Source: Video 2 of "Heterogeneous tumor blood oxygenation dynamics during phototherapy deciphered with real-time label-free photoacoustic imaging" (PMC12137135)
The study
The authors attach light-delivery fibres to an ultrasound/photoacoustic transducer and image blood oxygen saturation (StO2) in tumours during photodynamic therapy. Human FaDu head and neck cancer cells are grown under the skin of the lower back of Foxn1nu mice. Anaesthetised mice are lit at 690 nm for 15 min, 90 min after intravenous liposomal benzoporphyrin derivative, a light-activated drug.

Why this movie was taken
It tests deliberately uneven lighting in one high-fluence-rate mouse: 150 mW/cm2 from the left fibre, 50 from the right, 100 from each of the two facing the imaging plane. (The file name gives Video 2; the single white outline also resembles Video 1, a high-fluence-rate tumour filmed without this uneven arrangement, so the identification is not certain.) Top: greyscale ultrasound. Bottom: StO2 map of the same cross-section, from 750/850 nm photoacoustic images; blue low, red high (0-100%), black no haemoglobin signal. White outline: tumour region drawn from ultrasound. Labels give treatment stage and clock. About 5 min baseline, 15 min light, then 5-10 min after; about 4 s per image. Scale bar 2 mm.

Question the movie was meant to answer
Does StO2 in the tumour change before, during and after lighting, and if so when and where?

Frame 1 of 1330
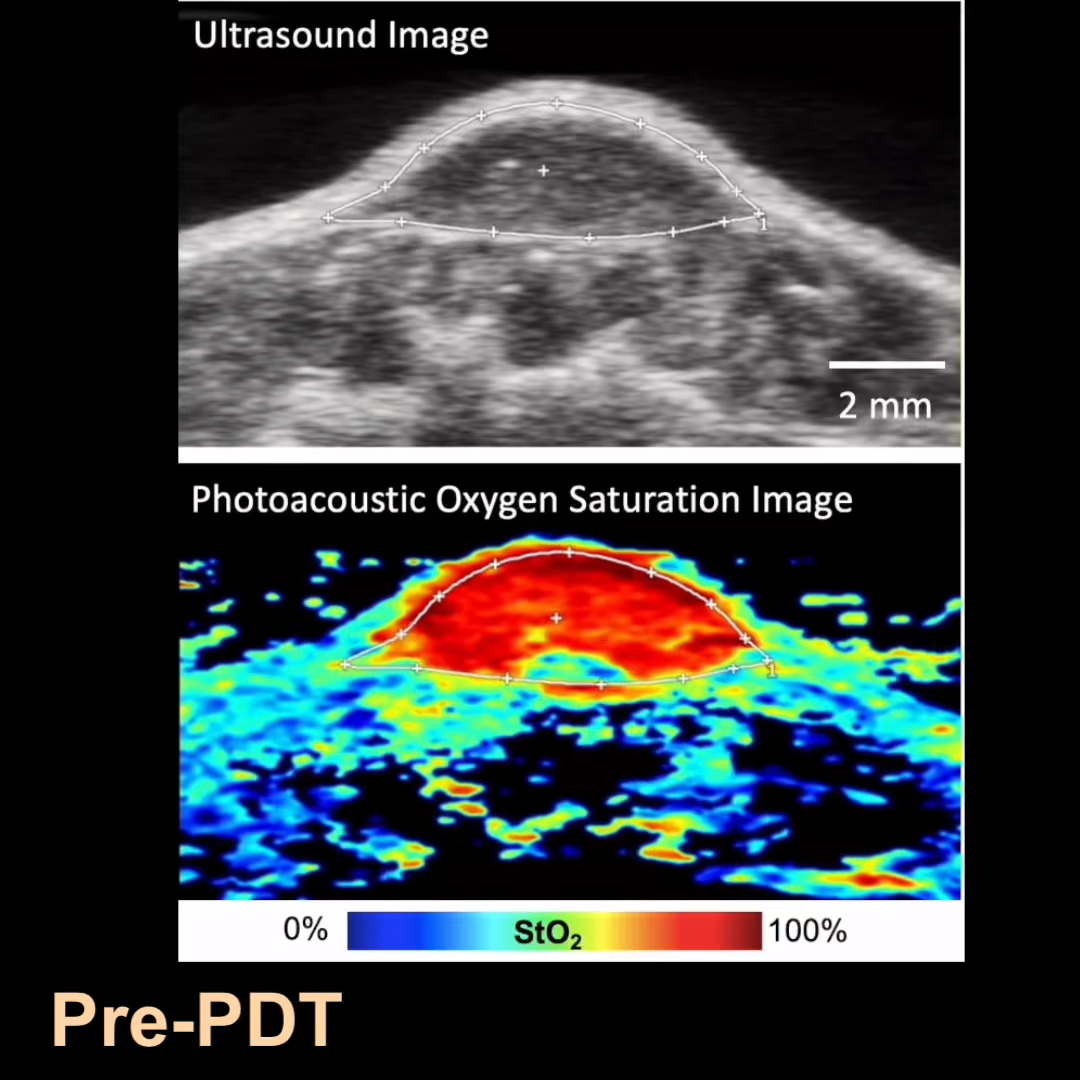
The system is a small human FaDu carcinoma under mouse skin, fed by vessels it has recruited from the host. Red cells deliver oxygen through those vessels, tumour cells and stroma consume it, and the haemoglobin saturation left in the blood reflects the balance of inflow and extraction; StO2 therefore reports blood, not tissue oxygen directly. By 90 min after injection, benzoporphyrin derivative is probably in both the vessel lining and tumour cells. Light at 690 nm will excite it to pass energy to oxygen, forming singlet oxygen. That chemistry consumes oxygen and can injure endothelium, so saturation could fall through photochemical demand, through constriction or clotting, or both. This animal was probably lit evenly: in the study's other film the tumour is outlined as left and right halves and mainly the left half loses oxygen, which suits the uneven lighting better than this single outline does.

Now, before treatment, the tumour is perfused with well-oxygenated blood: most of the outlined mass reads about 80-95%, highest beneath the skin, so it has a large oxygen reserve to lose. A pocket at its deep central margin reads only about 40-55%, possibly poorly supplied or venous blood, though wavelength-dependent light loss with depth can bias that value. The flanking and underlying host tissue also reads lower and patchier. Ultrasound shows a darker, fairly uniform mass doming the brighter skin, with no obvious large cavity.

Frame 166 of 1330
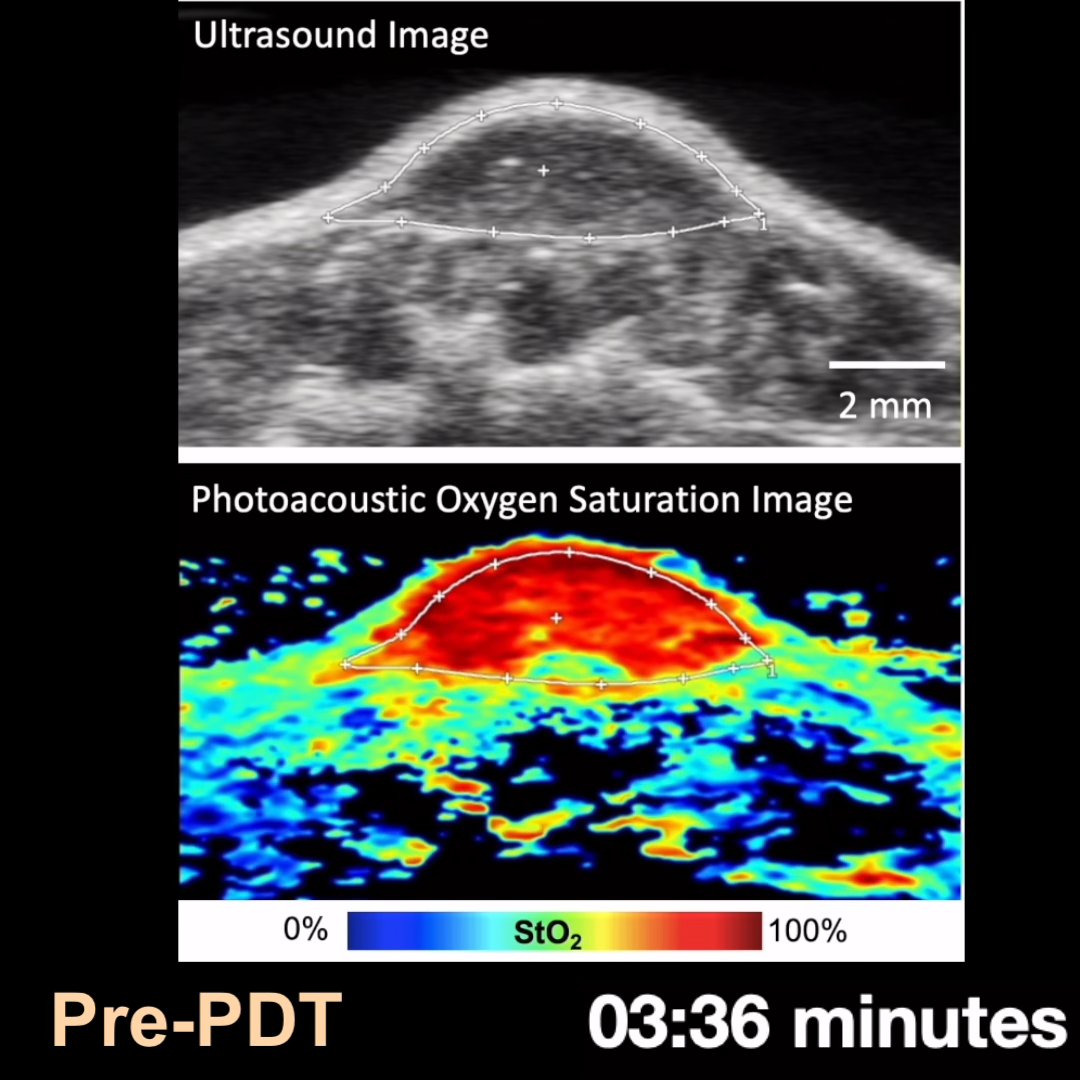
The tumour holds its oxygen supply steady over the first three and a half minutes without light. Most of the outlined mass still reads about 80-95%, so blood delivery and cellular extraction stay close to balance, and the circulating drug causes no desaturation in the dark over this period. The low pocket at the deep central margin keeps its place at about 45-55%, which favours a fixed feature of the local blood supply, or a fixed depth bias, over a brief fluctuation in flow.

The host tissue drifts only slightly: skin and shallow tissue on the flanks gain a few points, from the low to the mid 40s, and blood at the tumour's left corner gains about ten. Anaesthetised mice often breathe oxygen-rich gas on a warmed stage, so rising arterial saturation or skin vasodilation could explain this; slow drift in the two-wavelength signal could too. The tumour, already near the top of the scale, has little room to show such a rise. This baseline drift is upward, so it would not by itself explain a later fall.

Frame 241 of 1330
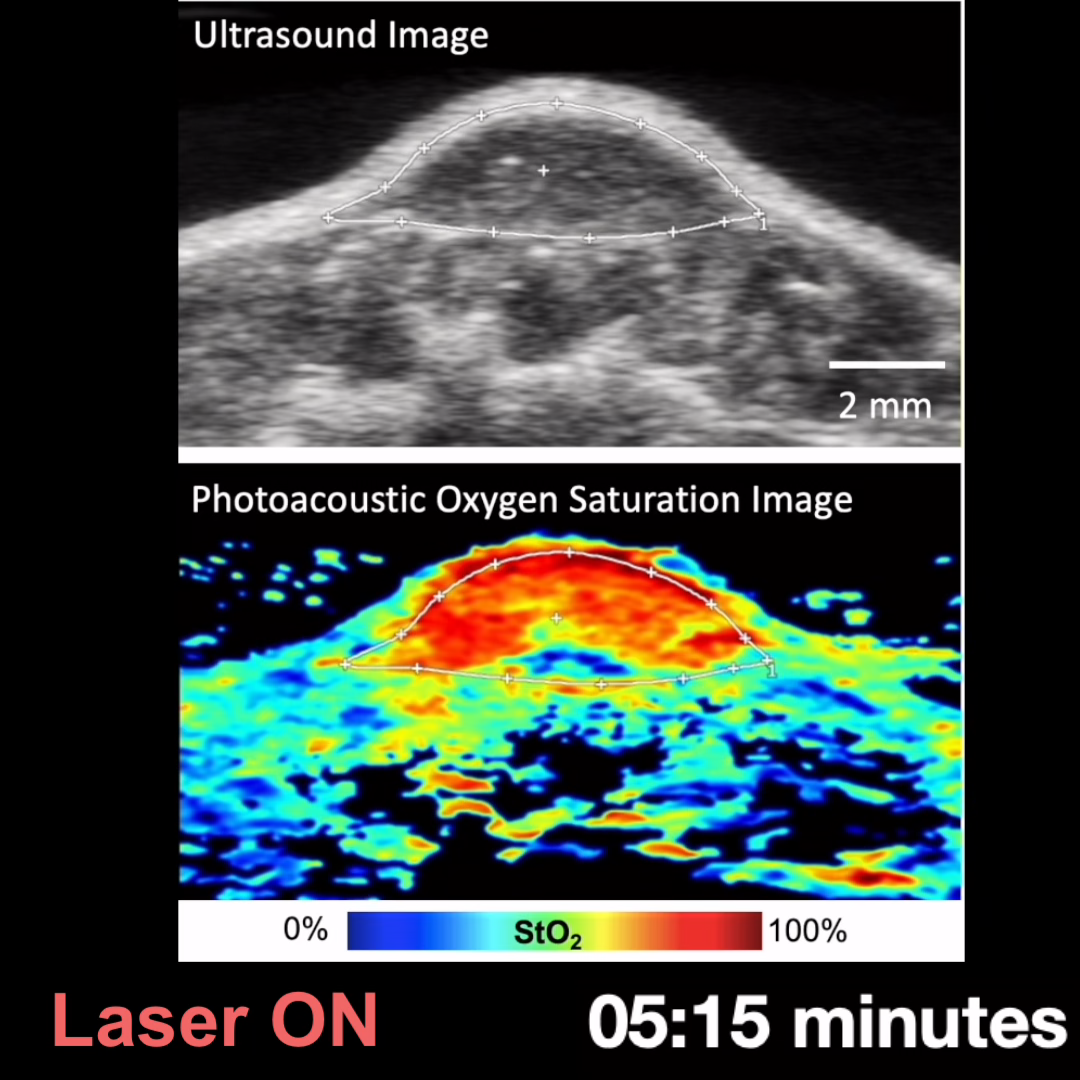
The tumour's blood abruptly loses oxygen around light onset: its mean saturation falls from about 84% to 71% within 20 s, after a steady baseline, and hardly recovers by 5:15. The left and right halves fall almost equally, by about 12-13 points, as even lighting would predict. The deep central pocket sinks further, from about 55% to 25-30%, and broadens upward, while blood beneath the skin stays above 90%. The fall begins at about 4:31, while the label still reads "Pre-PDT"; the label goes blank at 4:39 and reads "Laser ON" at 4:47. Either the label lags the light by some seconds, or something else started the fall.

If light did start it, this speed fits excited drug turning oxygen into singlet oxygen faster than flow replaces it, drawing oxygen off haemoglobin; a rapid fall in flow could add to it. The pocket, which keeps falling after the rest levels off, probably has least reserve. Flank skin dips by up to about 10 points as well, but the deep tissue does not change, so a signal offset across the whole map is unlikely, and the tumour's ultrasound texture holds steady through the step, which argues against movement.

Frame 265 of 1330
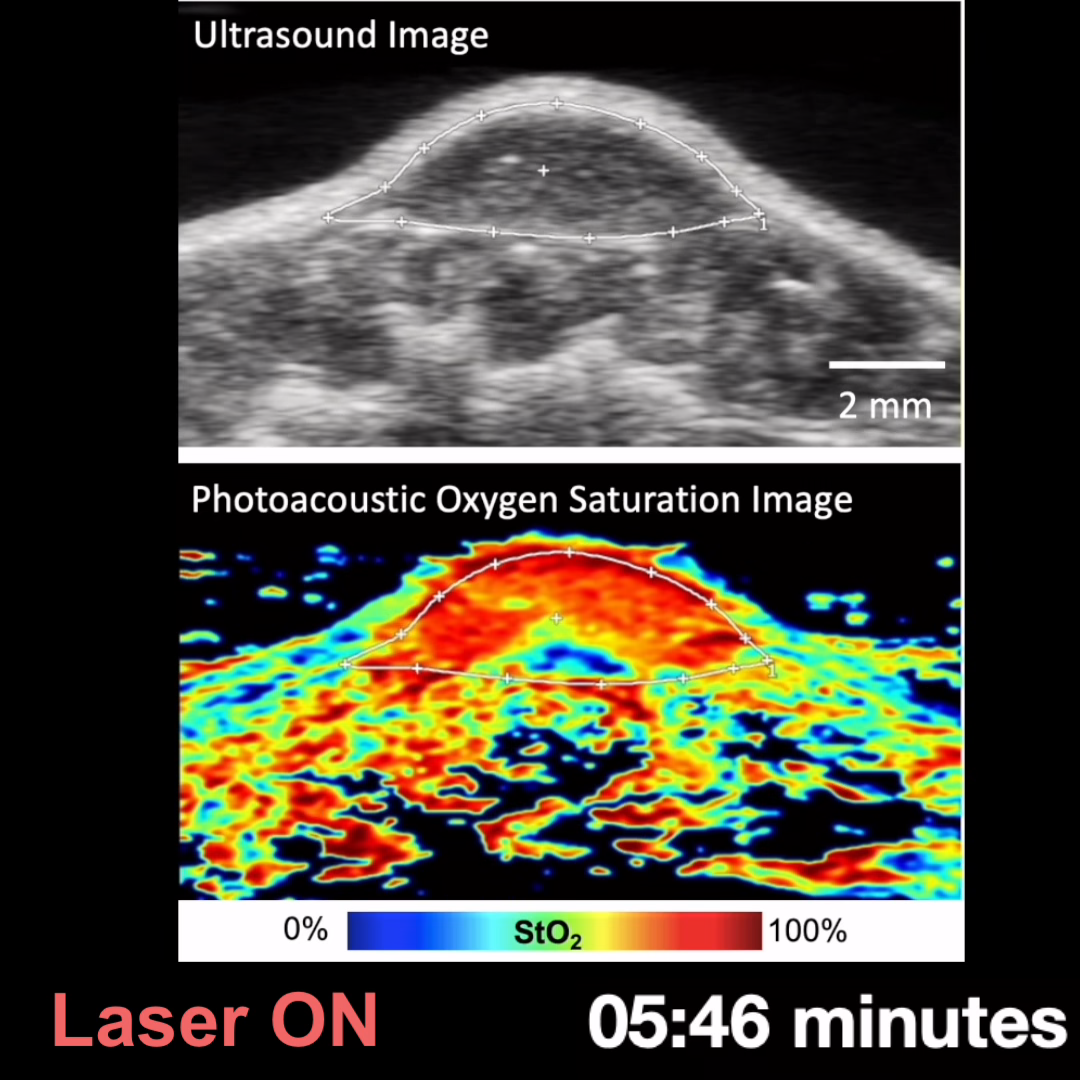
The tumour stops desaturating but does not regain what it lost: its mean saturation holds near 71-73% under continued light, against about 84% before, while the deep central pocket slips to about 20-25%. Supply and demand therefore seem to have reached a new, lower balance in most of the mass, with blood flow keeping pace with photochemical demand there but not in the pocket.

The larger change is in host tissue beneath it. Saturation there climbs progressively, from about 50% to 60-70% under the tumour's left part and from about 35% to 65% deep on the left flank, first on the left and then more widely. A rise in arterial oxygen or dilation of host vessels could do this; in Photofrin-treated mouse tumours, blood flow rises at the start of illumination before it falls (PMC7353010). Direct warming by the light is a weaker explanation, because the superficial left flank stays mostly near 40-50%.

Over the same half minute the fine ultrasound texture of the tumour changes progressively, most sharply by 5:46, when the saturation map also turns granular. The tissue has probably moved slightly relative to the imaged plane, so part of the host rise may come from seeing slightly different vessels.

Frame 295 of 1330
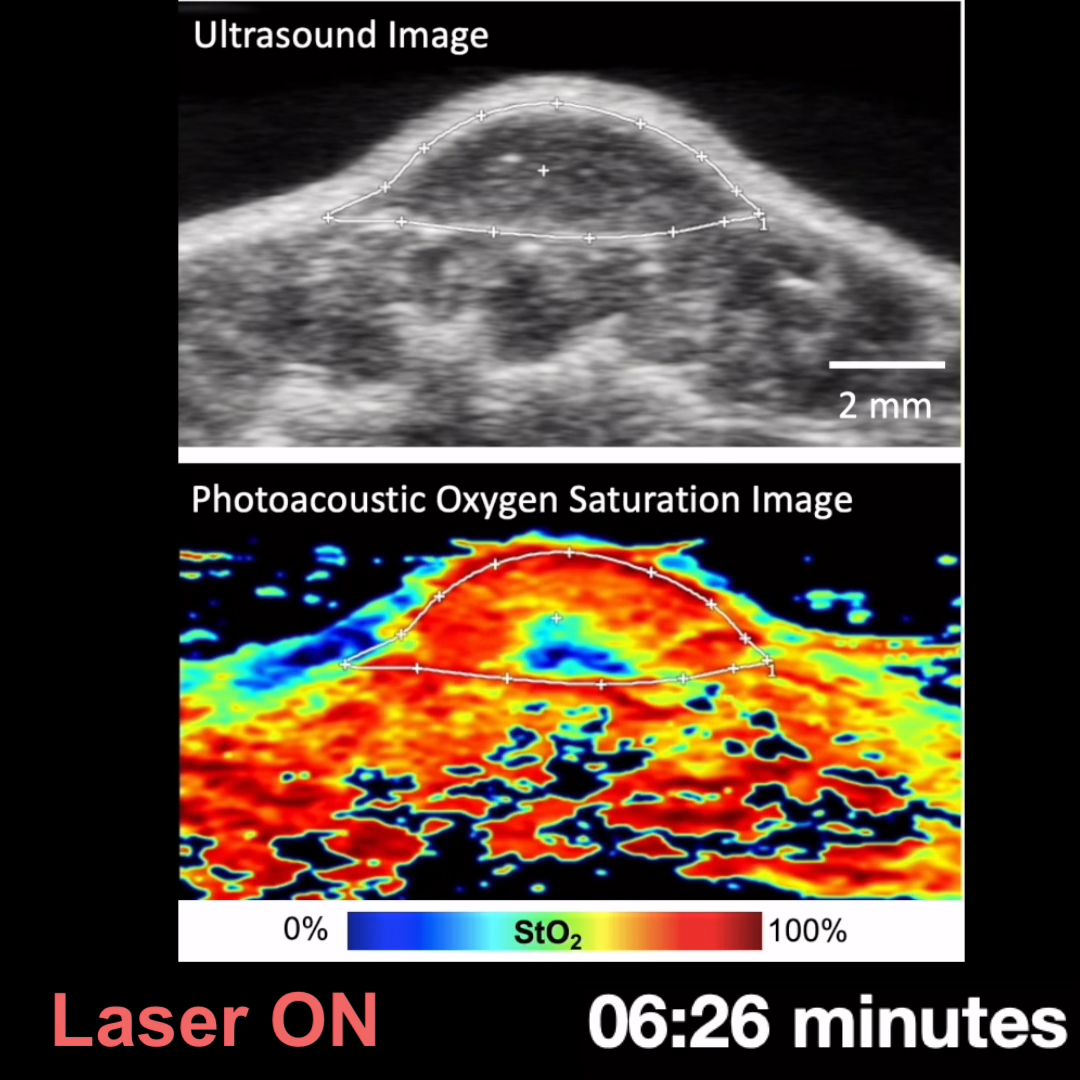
The host circulation and the poorly supplied part of the tumour are now moving in opposite directions. Saturation in the tissue beneath the tumour keeps climbing, to about 75-85%, and the right flank follows from roughly 50% to 60-65%. The granular texture is gone by 5:54, but the ultrasound texture of the tumour does not return to its earlier pattern, so a lasting small shift of the imaged plane may still contribute. The rise nevertheless continues after that texture has settled, which favours a real gain as well, from better arterial oxygenation or dilated host vessels.

Against that rise, the skin next to the tumour's left edge falls over about half a minute, from roughly 40-45% to 20% by 6:13, and stays there. Local photochemical consumption or reduced flow in skin vessels would fit.

Within the tumour, blood on both sides of the centre holds near 75-82%, but the low pocket spreads upward, and the centre slips from about 57% to 43%. Demand is probably outrunning supply there first.

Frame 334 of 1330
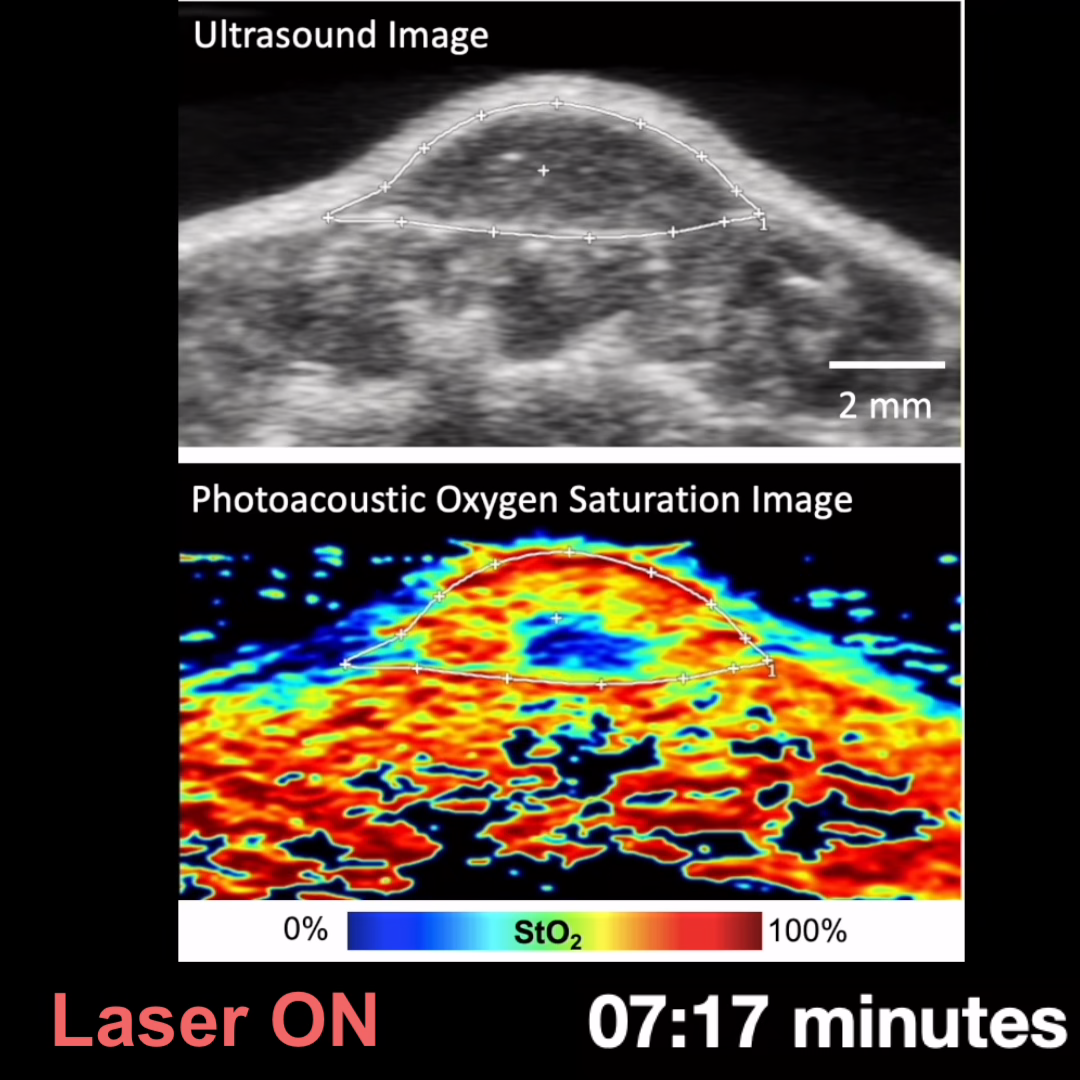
The tumour is now losing the balance between oxygen supply and demand, and the loss spreads outward from its poorly supplied interior. The centre falls from about 43% to 20%, the low pocket deepens to roughly 5-25% and widens sideways, and most quickly from about 6:54 the surrounding blood slips too. Both halves fall together, the left from about 71% to 61% and the right from about 68% to 56%. Blood beneath the skin at the crest stays above 90%. Host tissue below holds about 75-85%, so a fall in arterial oxygen is unlikely; continuing photochemical consumption, falling tumour perfusion, or both would fit. Light should weaken with depth, so limited inflow probably makes the core vulnerable.

The left-flank skin stays low, and the low zone reaches the tumour's left edge. Over the same period the skin next to the tumour's right edge falls from about 55% to 20-25%, while the tissue beneath it rises slightly. Skin on both sides has therefore followed the same course, about a minute apart. Granular texture at 7:17 may reflect movement, though the core's decline began earlier.

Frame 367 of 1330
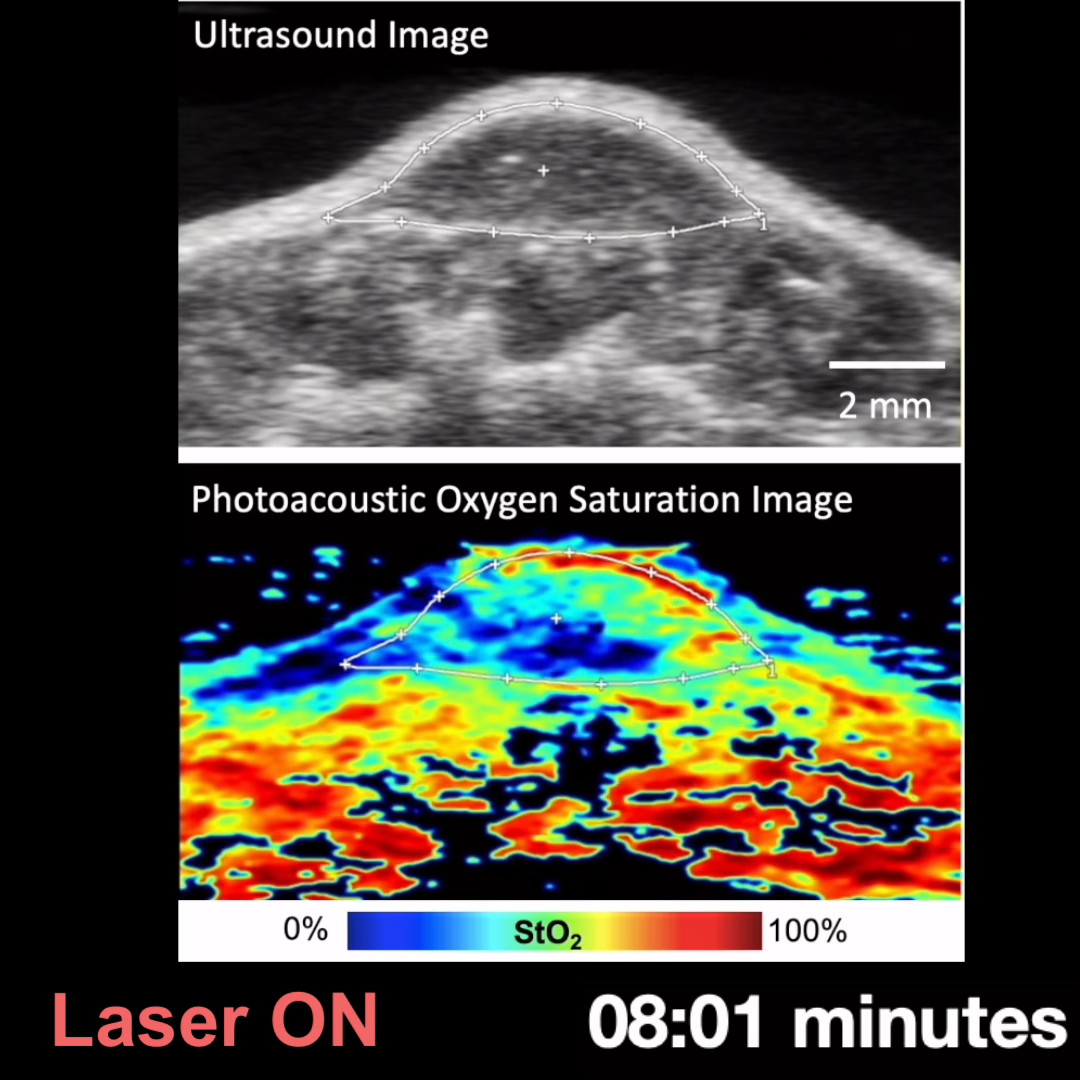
The whole tumour is now losing its oxygen supply, about three minutes into the light, and its left half falls faster. Both halves read about 54% at 7:25; by 8:01 the left is down to about 29%, merging the low core with the desaturated left flank, and the right to about 41%. The right shoulder beneath the skin stays near 80-95%, and a deep right patch holds about 55-75%.

Better feeding vessels on the right could produce this difference; if the lighting was even, light dose need not. Photochemical consumption should start with the light, so this delayed, accelerating loss probably adds falling perfusion, with trapped red cells giving up their oxygen. In Photofrin-treated mouse tumours lit at 150 mW/cm2, blood flow also rises and then falls steeply (PMC7353010). In rats, benzoporphyrin derivative lit within 30 min of injection blocked tumour vessels with platelet aggregates rather than wall constriction, but caused no acute change when lit after 180 min (PMC2362794), so clotting is possible at 90 min but not assured. Haemoglobin signal persists, so the blood has not simply left.

Host tissue just below the tumour slips from about 73% to 60%, while deeper blood stays higher, again arguing against a systemic fall. Ultrasound anatomy is steady, so movement is an unlikely cause.

